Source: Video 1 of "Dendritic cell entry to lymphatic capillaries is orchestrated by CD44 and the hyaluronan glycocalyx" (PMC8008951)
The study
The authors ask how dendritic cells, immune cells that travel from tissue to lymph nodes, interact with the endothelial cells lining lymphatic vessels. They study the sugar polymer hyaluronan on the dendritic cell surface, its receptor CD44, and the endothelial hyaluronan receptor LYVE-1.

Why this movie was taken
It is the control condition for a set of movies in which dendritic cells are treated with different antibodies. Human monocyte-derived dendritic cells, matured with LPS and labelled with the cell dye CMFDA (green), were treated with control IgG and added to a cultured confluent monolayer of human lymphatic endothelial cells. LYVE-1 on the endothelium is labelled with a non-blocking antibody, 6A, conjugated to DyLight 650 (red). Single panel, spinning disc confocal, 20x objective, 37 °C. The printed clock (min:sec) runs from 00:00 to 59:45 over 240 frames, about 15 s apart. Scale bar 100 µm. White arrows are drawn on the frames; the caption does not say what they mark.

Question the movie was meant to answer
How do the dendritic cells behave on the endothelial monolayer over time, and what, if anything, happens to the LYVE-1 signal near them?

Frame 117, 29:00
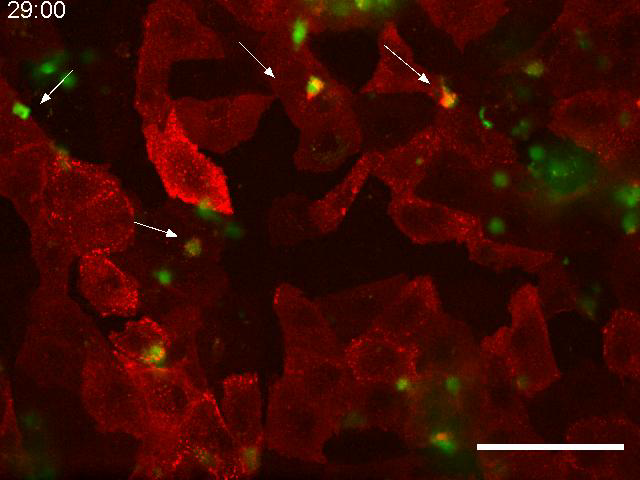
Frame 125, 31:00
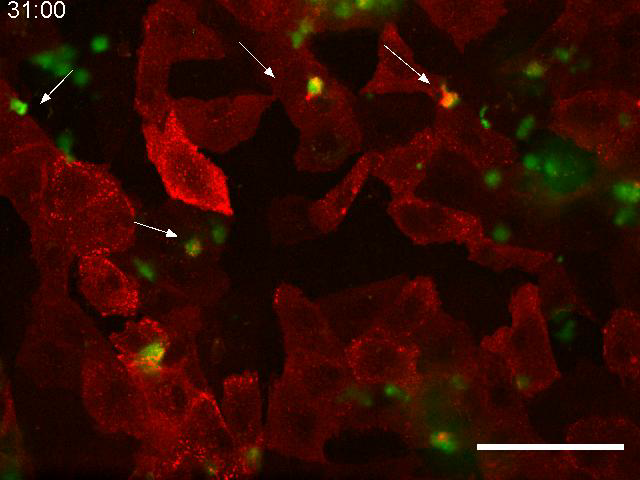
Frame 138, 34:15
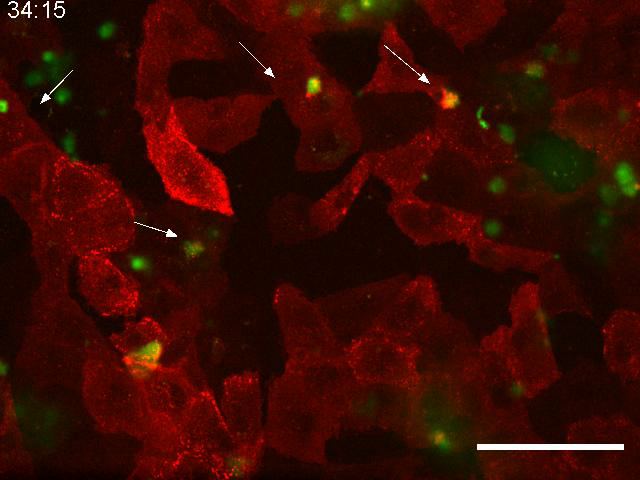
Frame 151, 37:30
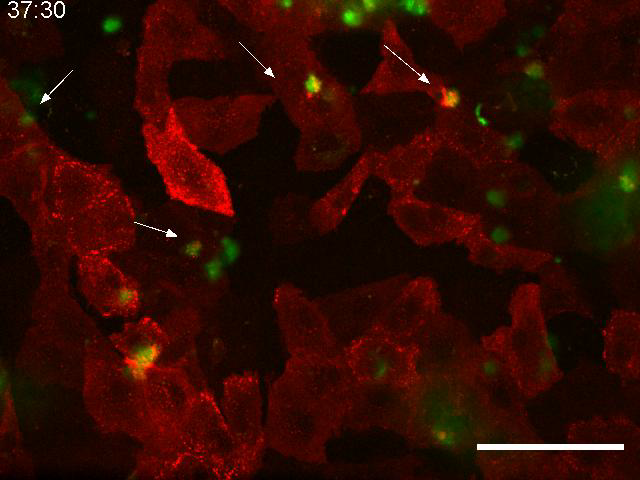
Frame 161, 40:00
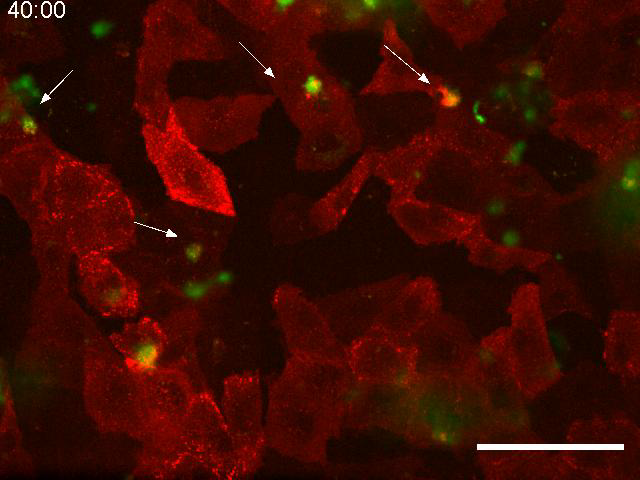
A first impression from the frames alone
A small endothelial cell loses LYVE-1-rich outline as the dendritic cell on it gains label and moves off with it. Before the dendritic cell engages, the endothelial cell appears as a near-complete rounded LYVE-1 profile. Label around the dendritic cell then more than triples (29:00 to 37:30), condenses into a wedge and crescent, and moves with the cell. Meanwhile the endothelial profile looks reduced to an upper remnant with few puncta. Local loss beside local gain suggests transfer or dragging of receptor from one endothelial cell. Trogocytosis-like stripping or membrane pulling is my inference; endothelial retraction or folding could give the same picture. This is the best place in the movie to ask where the label comes from.

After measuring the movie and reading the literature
Endothelial rim shifts with the dendritic cell
In one contact, an immune cell settled on the edge of a small lymphatic endothelial cell, the LYVE-1 receptor there became brighter, and the bright patch and the immune cell then shifted together by about 12 micrometres while the endothelial cell narrowed but was not stripped; whether the immune cell did the pulling is untested.

Not tested: whether receptor passes to the dendritic cell, and whether the dendritic cell pulls. No membrane dye or z-stack exists and the dendritic cell never leaves. One available control went against pulling as a necessary cause: in the IM7 movie an endothelial cell's end narrows from 36 to 11 pixels with no stably attached dendritic cell there.

What is seen, in one event: a dendritic cell crosses a small endothelial cell and stops on its LYVE-1-rich lower rim from frame 112. Label under it rises to 1.44 times the pre-contact value of the same pixels at 37:30 and 1.72 times near the end. It does not triple. Green dye does not bleed into red.

The endothelial cell is not reduced to a remnant. Its upper half keeps its mean label (70 before, 70 at the end) and its outline persists. What changes is below: the dendritic cell and the red patch move about 12 um together. Outside the dendritic-cell mask, the right rim shifts inwards by 8 pixels and the old rim band dims from 144 to 107. A 60-pixel window is 6% up at 37:30 and ends 1.3% down, within the spread of comparison regions at the end. Local gain beside local loss is therefore best read as relocation, not stripping.

Several results limit this. The late rim position is read where the dendritic cell sits, so fresh clustering under a moving cell would give the same co-movement; lower-half matching fails late; some rim readings changed before contact; and shifting cells elsewhere also give balanced gains and losses. I put relocation of an attached rim at about 65%, split almost evenly between pulling by the dendritic cell and reshaping by the endothelial cell.

Counts: six LYVE-1-bright contacts in the movie, two beginning during it, and one of those two shows this. The other ends with a 22% net rise. None of three other movies opened shows it, and one of those is a zoom of this movie.

The source paper reports LYVE-1 clustering at contacts and shows this field in Fig 3C with tracks, but not rim movement or a label balance. The nearest opened review describes redistribution to the contact and, as unpublished, disengagement without shedding. What is left as new is a single time-resolved case. A second endothelial membrane dye with z-stacks, followed until the dendritic cell leaves, would decide it.

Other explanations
(a) Endothelial reshaping or retraction carries the DC: about 30%, part of the best reading. For: V3 cell narrows 36 to 11 px without a stable DC, already 36 to 31 by frame 80 before DCs pass its tip; some rim readings in the target changed before contact. Against: the lower rim is still for frames 20-120 and changes only after the DC arrives.
(b) LYVE-1 clusters form anew under the DC as it steps from the small cell onto the cell below, with no dragged rim: about 20%. For: clusters are expected under any DC; lower-half matching fails; a bright strip of the neighbour pre-existed at y about 368. Against: the old rim dims to 107 from 144 and the right rim moves inwards outside the DC mask, and the net total does not stay raised.
(c) Trogocytosis or stripping onto the DC: about 10%. For: label moves with the DC. Against: no net loss, upper half unchanged, patch still joined to the outline; not testable without departure.
(d) Optical or focus effect only: about 5%. Against: no bleed. Focus may explain part of the transient gain.

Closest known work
Nearest: PMC8008951 (source, opened in passages) and PMC8393520 (group review, opened in passages). Same: LYVE-1 is redistributed to the DC contact at the uropod; the review adds, as unpublished, that DC disengagement appears not to require shedding of LYVE-1, and that hyaluronan can cause transient junctional retraction. Left as new: one time-resolved case where contact label and an endothelial rim relocate together with no net local loss. PMC13297582 (2026 review, opened in passages): uropod retraction and tractive forces; no dragged rim in the passages read. PMC11926218 (opened in passages): hyaluronan peels off LYVE-1 by sliding, against tearing receptor off. PMC9358840 (opening passages): neutrophils take endothelial JAM-C and VE-cadherin membrane during transmigration, a precedent for stripping in another cell pair. PMC8039384 (listed by search, not opened): forces between leukocytes and vascular endothelium.

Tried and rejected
Bleed-through (none). Field drift (overlay-locked; retry crashed; per-cell matching at most 3 px). Net loss: not found in 60-100-px windows; a 40-px window shows -11% at the end as the patch leaves it. Tripling: not found as a ratio. Steady widths of the upper outline: the peak-to-peak measure was too noisy to use. Centroid correlation as proof of dragging: rejected, since clusters follow any DC.

